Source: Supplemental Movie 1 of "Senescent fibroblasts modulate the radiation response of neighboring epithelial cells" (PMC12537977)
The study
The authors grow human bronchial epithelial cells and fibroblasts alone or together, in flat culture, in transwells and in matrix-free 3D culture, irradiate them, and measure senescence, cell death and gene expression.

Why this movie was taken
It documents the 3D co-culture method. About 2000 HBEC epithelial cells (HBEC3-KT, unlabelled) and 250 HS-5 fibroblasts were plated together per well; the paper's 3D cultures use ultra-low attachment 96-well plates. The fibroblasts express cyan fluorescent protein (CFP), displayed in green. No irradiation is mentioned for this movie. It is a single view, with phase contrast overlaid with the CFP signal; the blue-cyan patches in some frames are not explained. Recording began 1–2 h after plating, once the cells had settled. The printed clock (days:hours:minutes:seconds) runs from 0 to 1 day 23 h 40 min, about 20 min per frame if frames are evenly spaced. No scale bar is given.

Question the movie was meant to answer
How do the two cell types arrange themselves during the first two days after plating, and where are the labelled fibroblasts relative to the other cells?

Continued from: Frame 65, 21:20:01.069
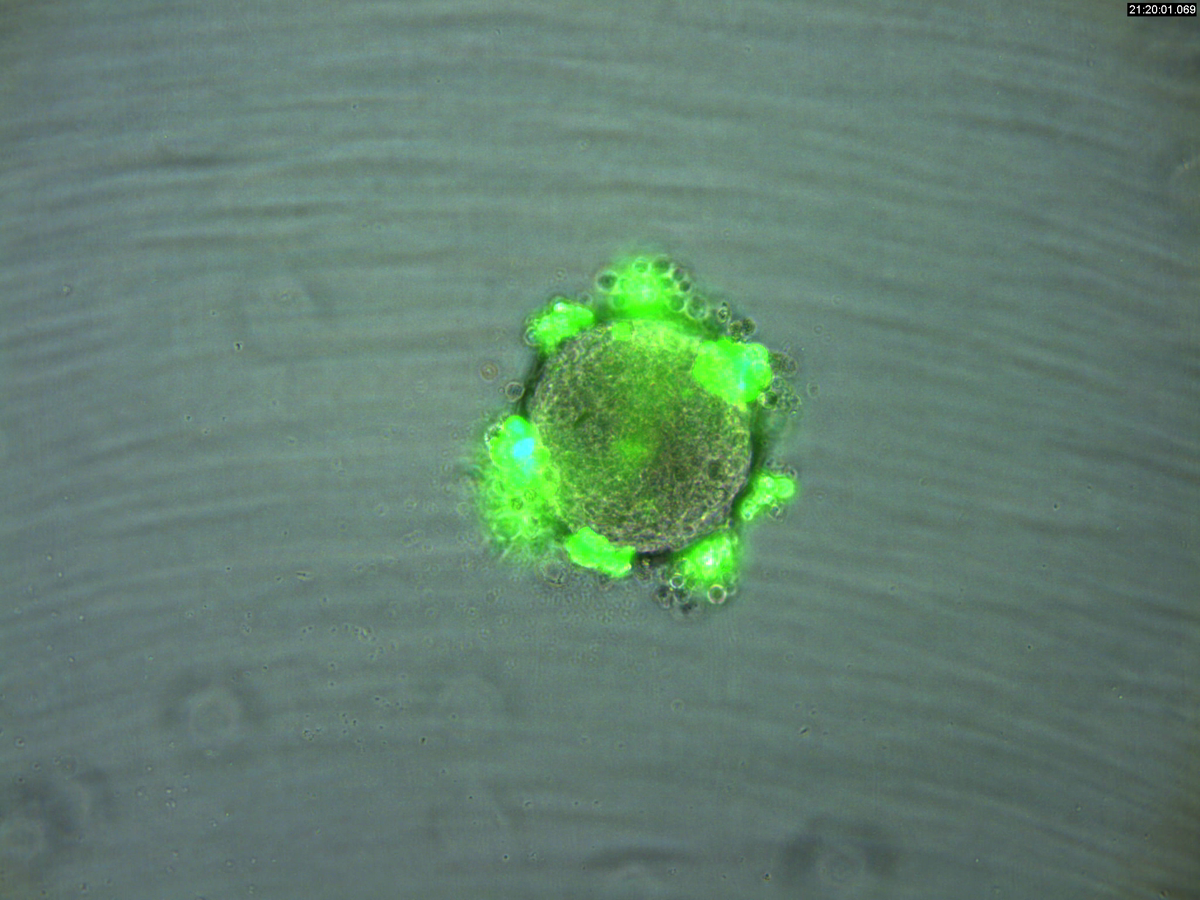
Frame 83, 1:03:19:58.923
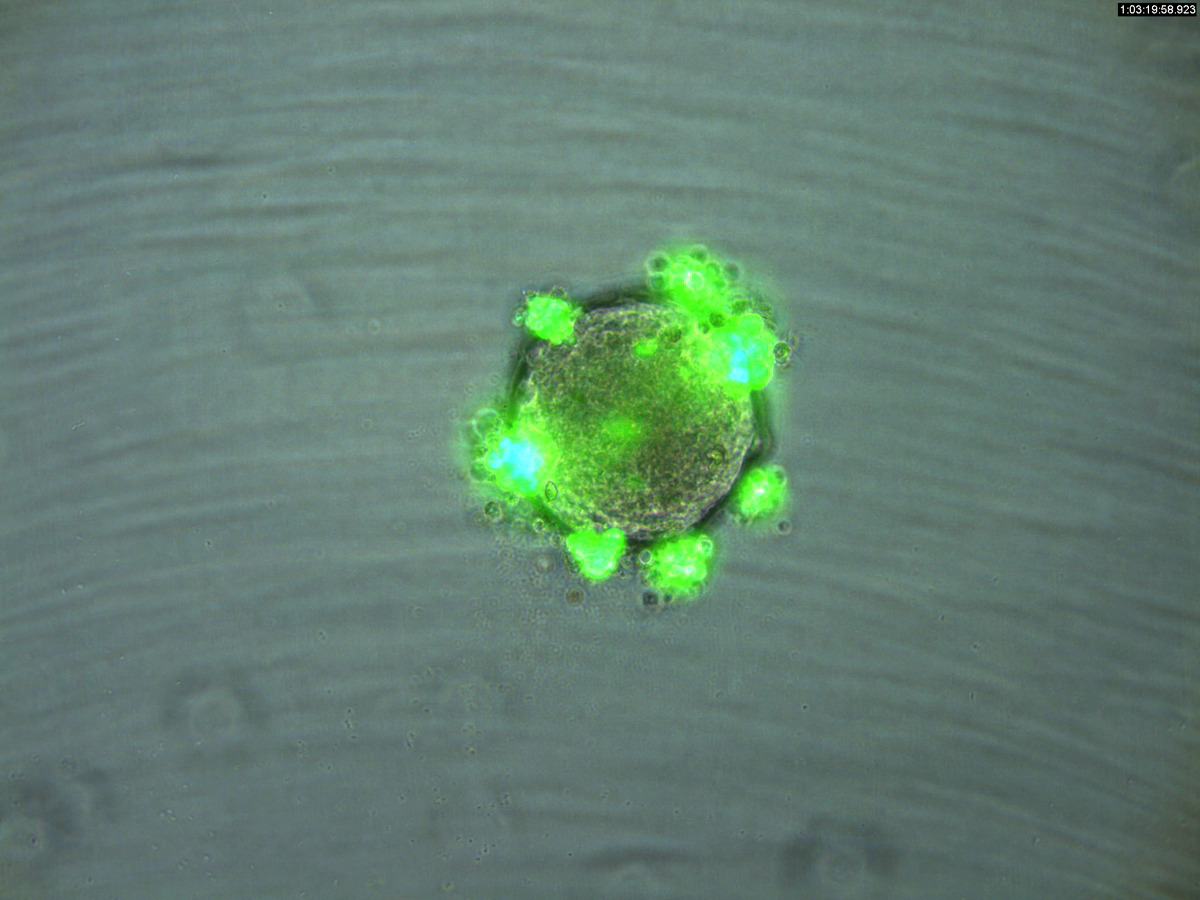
The fibroblasts are contracting into compact knobs on an epithelial core whose size stays essentially constant. Clumps that lay flattened along the core, at its upper left and lower left, round up and protrude on narrower contacts, and the small right clump also beads. The left clump's diffuse tail largely disappears by the end, probably drawn in, though turning may have hidden part of it. This supports stronger fibroblast–fibroblast than fibroblast–epithelium adhesion, with actomyosin tension probably rounding each knob.

Merging has slowed: about seven clumps remain. Only the top and upper-right clumps come together, and their touching outlines could be overlap in projection. Most clumps shift slightly counterclockwise until about 23–24 h, then clockwise together, so the spheroid is probably rocking rather than its fibroblasts migrating independently. The left clump barely follows, so tilt or local crawling may contribute. The central CFP spot persists, so a few fibroblasts still lie within, above or below the core.

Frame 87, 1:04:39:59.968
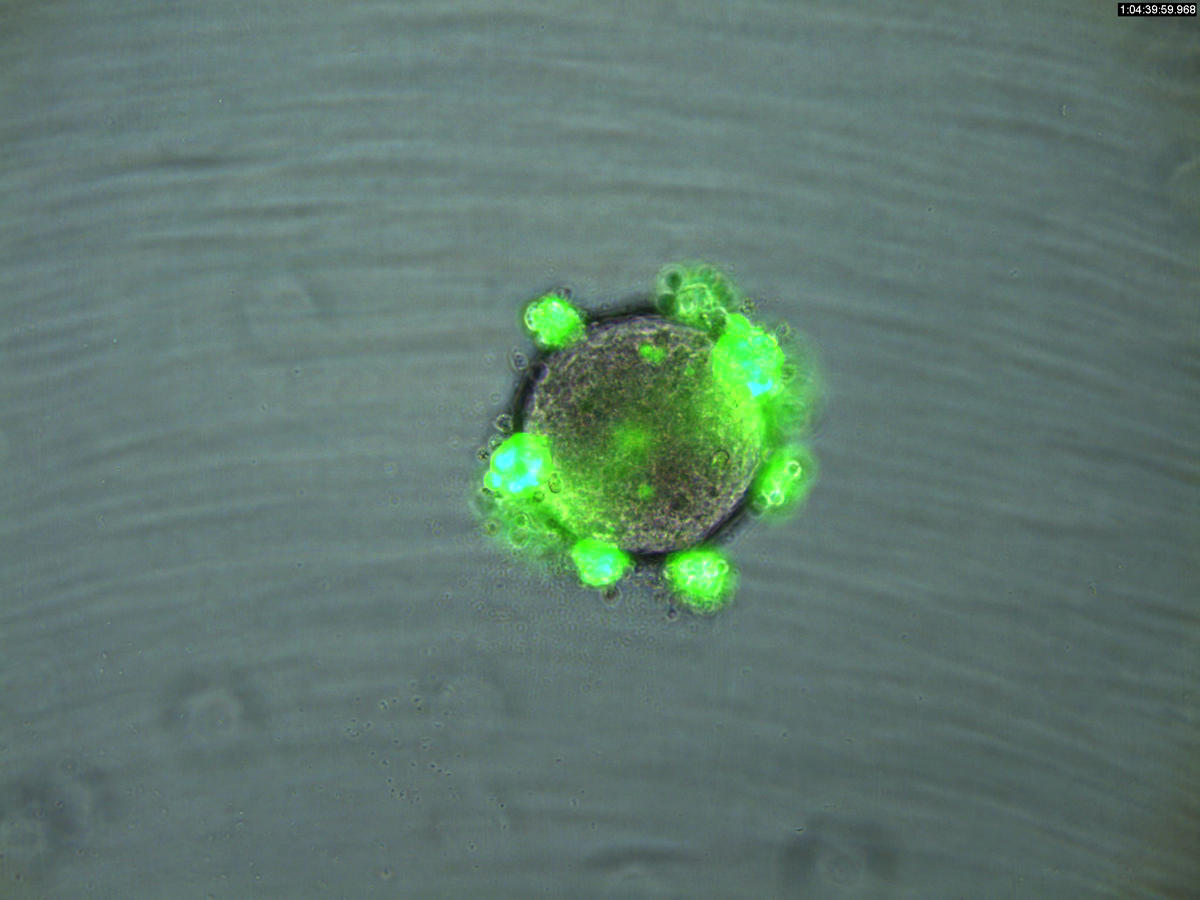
The spheroid keeps its layout: a size-stable epithelial core carries about seven fibroblast knobs, and neither sorting nor merging clearly advances over these 80 minutes. The lower-left and upper-left knobs become rounder and smoother, consistent with continued cohesion and actomyosin tension within each, although part of the final sharpness may reflect a focus change. Most knobs barely move around the core, but the small right knob creeps about 20° up its flank while the epithelium turns less than 5°, suggesting local crawling or slight tilt rather than whole-spheroid rotation.

A diffuse CFP-marked mass is again evident below the left knob, so the earlier tail was probably hidden or out of focus rather than drawn in. A second blurred mass appears outside the rim near the right knob. The top knob holds most of its CFP brightness for an hour, then dims abruptly in the last 20 minutes and shows round, poorly labelled cells. Such a sudden change alongside the new right-hand mass fits tilt out of focus better than death, though some cells may be swelling and dying. CFP spots over the core persist, and a lower one becomes clearer, so a few fibroblasts still lie within, above or below the epithelium.

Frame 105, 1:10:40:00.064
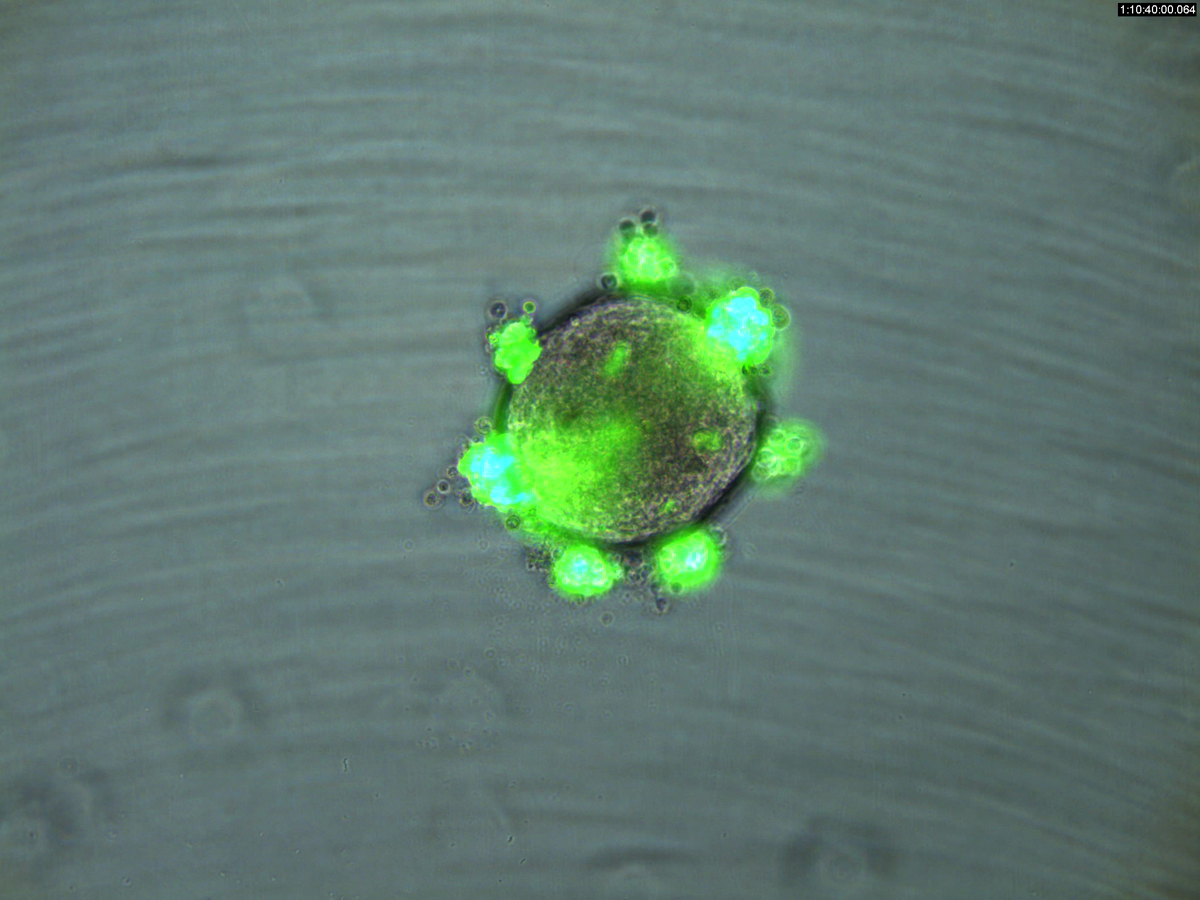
The spheroid keeps its sorted layout, an epithelial core of nearly constant size carrying seven fibroblast knobs, so cohesion and packing still appear balanced. The upper and left knobs shift counterclockwise by about 15–20° while the lower ones barely move. The epithelium itself turns about 10° the same way, with its largest single step near 30 h, so the whole spheroid probably rotates and tilts, with some local crawling possible. The diffuse fibroblast mass beside the left knob stops protruding by about 32 h and the one beside the right knob between about 32 h 30 min and 34 h, while CFP haze strengthens over the lower-left core. They probably roll above or below the epithelium or pull onto its surface; this is not evidence of invasion.

The top knob is dimmest at about 29–30 h, then brightens steadily and stands out on a narrow contact, so its earlier fading was mostly tilt or focus rather than death. By contrast, the upper-left knob becomes smaller and ragged after about 33 h, and dark, round cells with little CFP collect around several knobs. These are probably shed or dying cells, of either type. Persisting spots over the core leave complete exclusion unproven.

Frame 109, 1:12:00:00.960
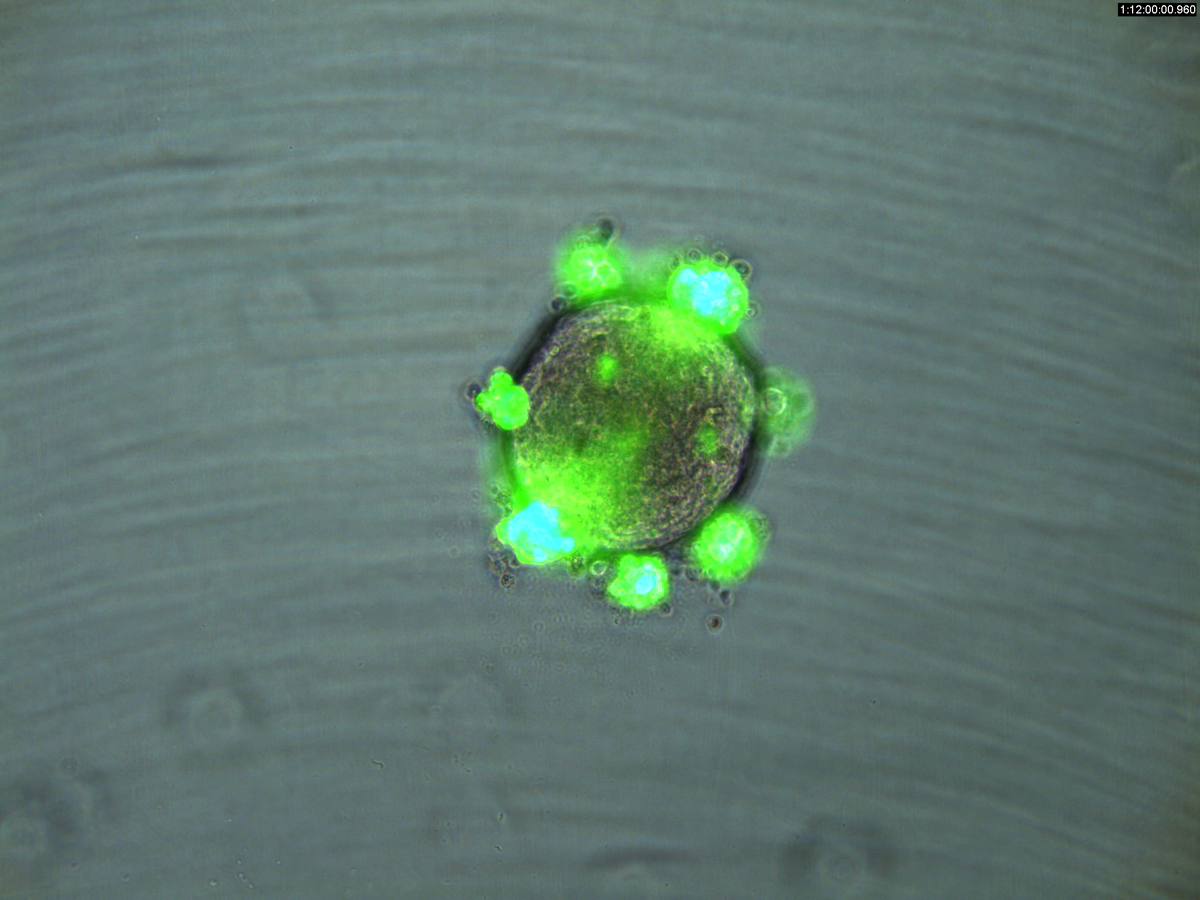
The spheroid now turns as a unit and carries its fibroblast knobs with it, while core size and sorting stay essentially unchanged. All seven knobs shift counterclockwise around the epithelium by roughly 15–25°, fastest before about 35 h 20 min and more slowly afterward. The epithelium's own granular texture turns by about 20° in the same steps, from inner core to rim, so the knobs ride on the core rather than slide or migrate independently. The turn could be driven passively, by fluid motion or shifting balance, or by collective traction. CFP spots over the core turn less, by about 10° or under, so they probably lie at another depth and the movement probably includes tilt.

The knobs stay separate and none merges, although upper neighbours come closer. The lower-left CFP haze travels beside its knob, suggesting one connected fibroblast mass extending above or below the core. The right knob pales and blurs, probably by leaving focus. Dark, round cells follow several knobs, so some remain attached, but this does not establish whether they are dying.

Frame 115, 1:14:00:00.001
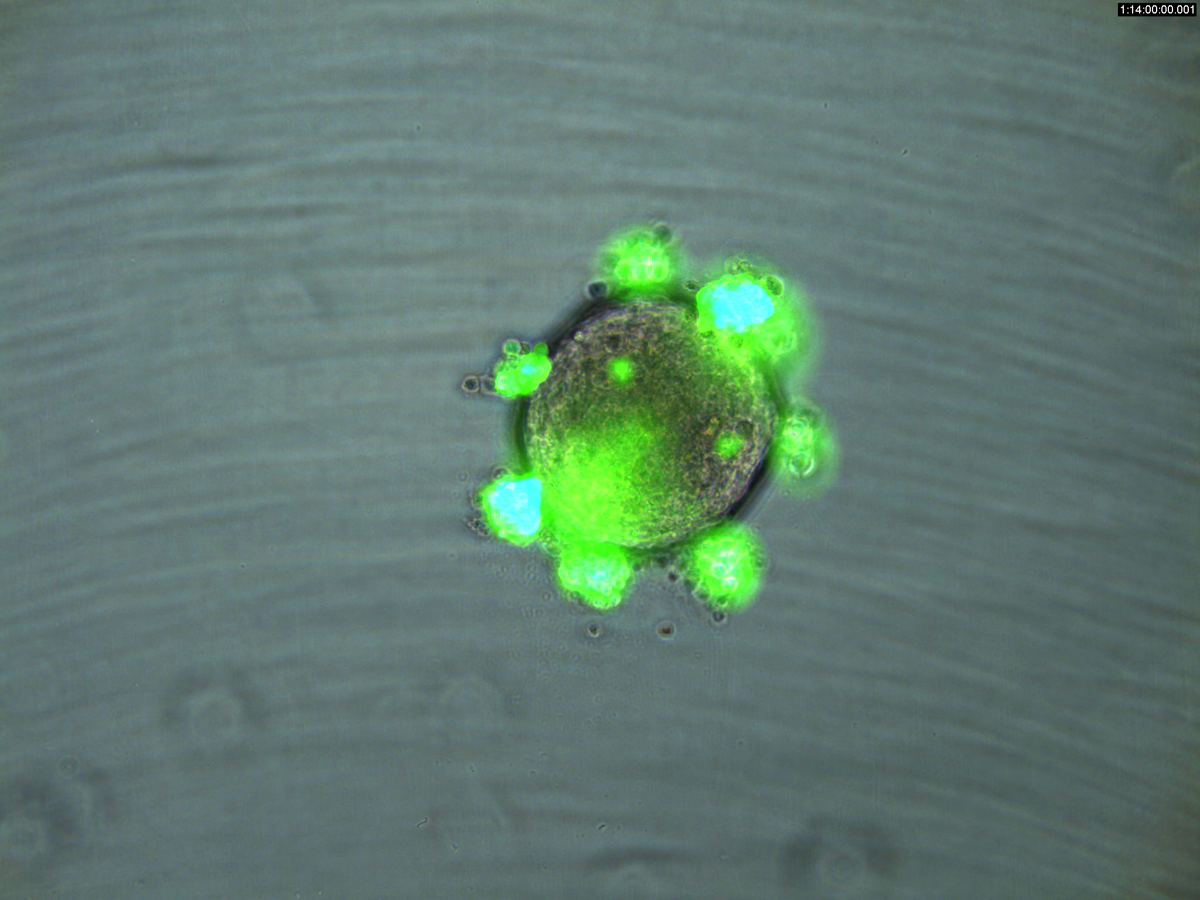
The spheroid keeps its size and sorted layout but now turns back: all seven fibroblast knobs shift clockwise by roughly 5–25°, gradually, undoing much of the earlier counterclockwise swing. The epithelial texture turns clockwise with most of them, by about 10°, in the inner core as well as near the rim. Whole-spheroid rotation therefore explains most of this swing, without widespread sliding of knobs over the epithelium. The two knobs at the lower left go further than the core, so local crawling or tilt probably adds to it. The two CFP spots over the core and the lower-left haze barely turn, probably because they lie at another depth in a tilting spheroid.

The lower-left knob moves away from the haze as the bottom knob draws against it, so my earlier reading of haze and lower-left knob as one connected mass looks doubtful. Beside the upper-right knob, a blurred fibroblast mass emerges past the rim as CFP over the adjacent core fades, probably swinging out from above or below. The right knob sharpens and brightens, supporting focus loss rather than death. No knobs clearly merge.

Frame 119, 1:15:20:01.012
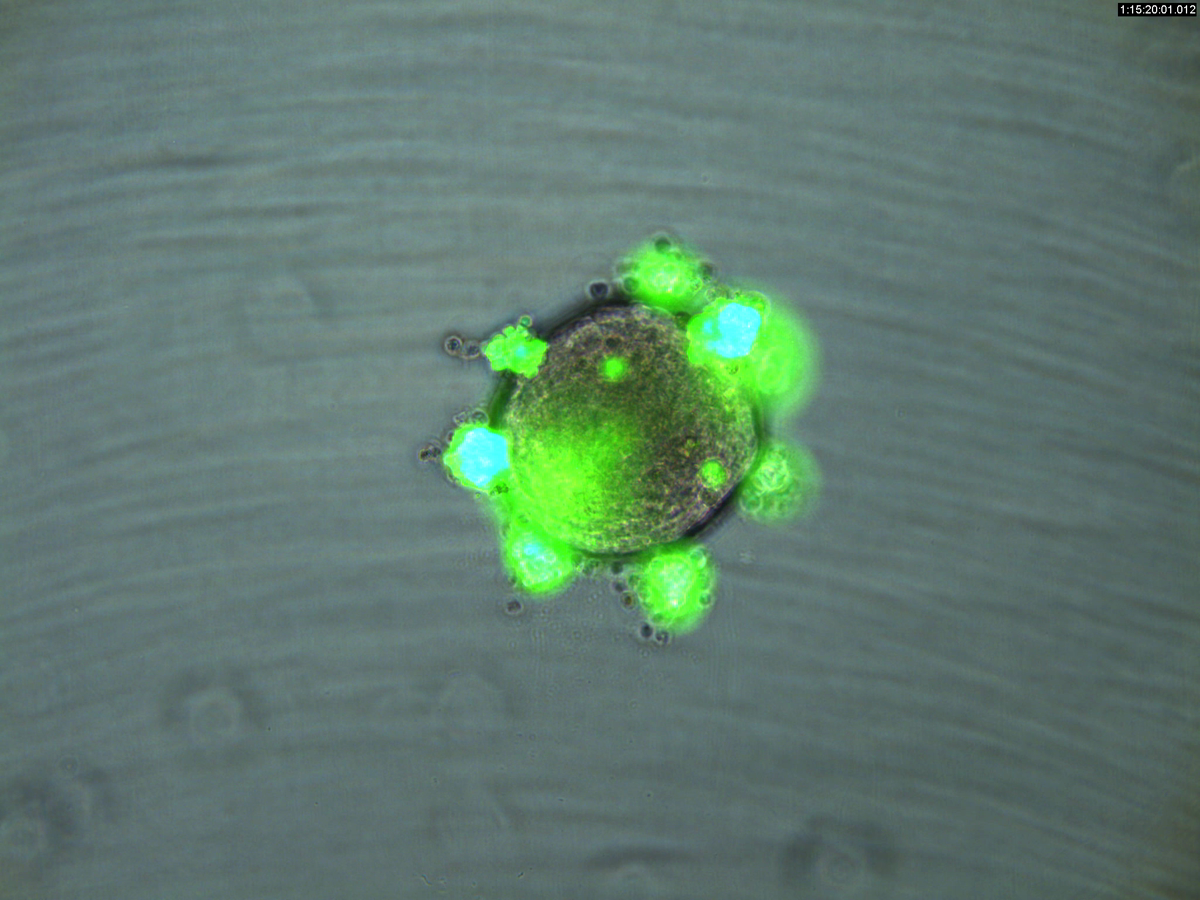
The whole spheroid now turns almost as one body, with its epithelial core staying the same size and its fibroblasts still sorted into seven knobs. All the knobs move clockwise by roughly 10–20°, the epithelial texture turns by about 12°, and this time the two CFP spots and the haze over the core turn by a similar amount with them. Loose cells beside the rim are carried along too, so they are tethered or swept in moving fluid. Collective cell traction could also drive the turn; the movie cannot separate the two.

The blurred fibroblast mass beside the upper-right knob protrudes further past the rim while staying out of focus, and the right knob dims again late, so some tilt probably accompanies rotation. CFP haze reaches the rim between the left and bottom knobs, though this may be overlap rather than joining. The upper-left knob looks smaller and more jagged, perhaps from loosening or shedding cells, or from a changed view.

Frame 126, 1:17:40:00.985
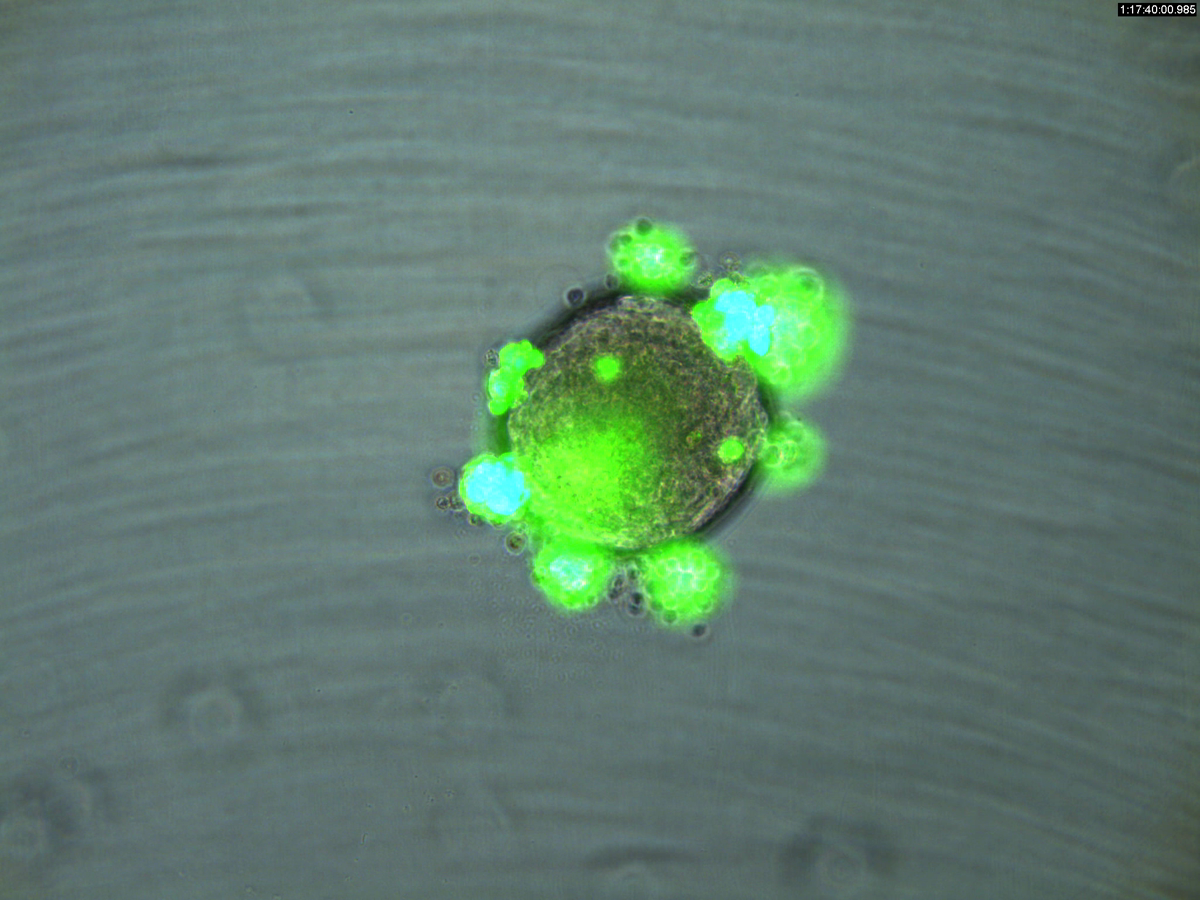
The spheroid swings back counterclockwise while its epithelial core stays the same size, so it is rocking rather than spinning steadily. The left, upper-left and lower-left knobs and both CFP spots over the core turn by roughly 10–20°, gradually at first and faster on the left side in the last 20 minutes. The epithelial texture turns the same way by only about 5–10°, and the bottom and upper-right knobs keep nearly the same bearing. Whole-spheroid rotation therefore explains only part of the shift; tilt, local crawling or sliding probably contributes.

The fibroblast mass beside the upper-right knob protrudes further, and round cells become visible at its margin. It is therefore probably rolling toward the focal plane, although growth could add to it: the bottom knob's CFP area also rises by about a tenth and the brightest part of the upper-right knob spreads. The lower-left knob approaches the bottom knob, but round cells still lie between them and no merger is clear.

The upper-left knob becomes two-lobed and lies along the epithelium, perhaps by spreading or by turning side-on. Its cells hold together, which weakens my suggestion that it was loosening.

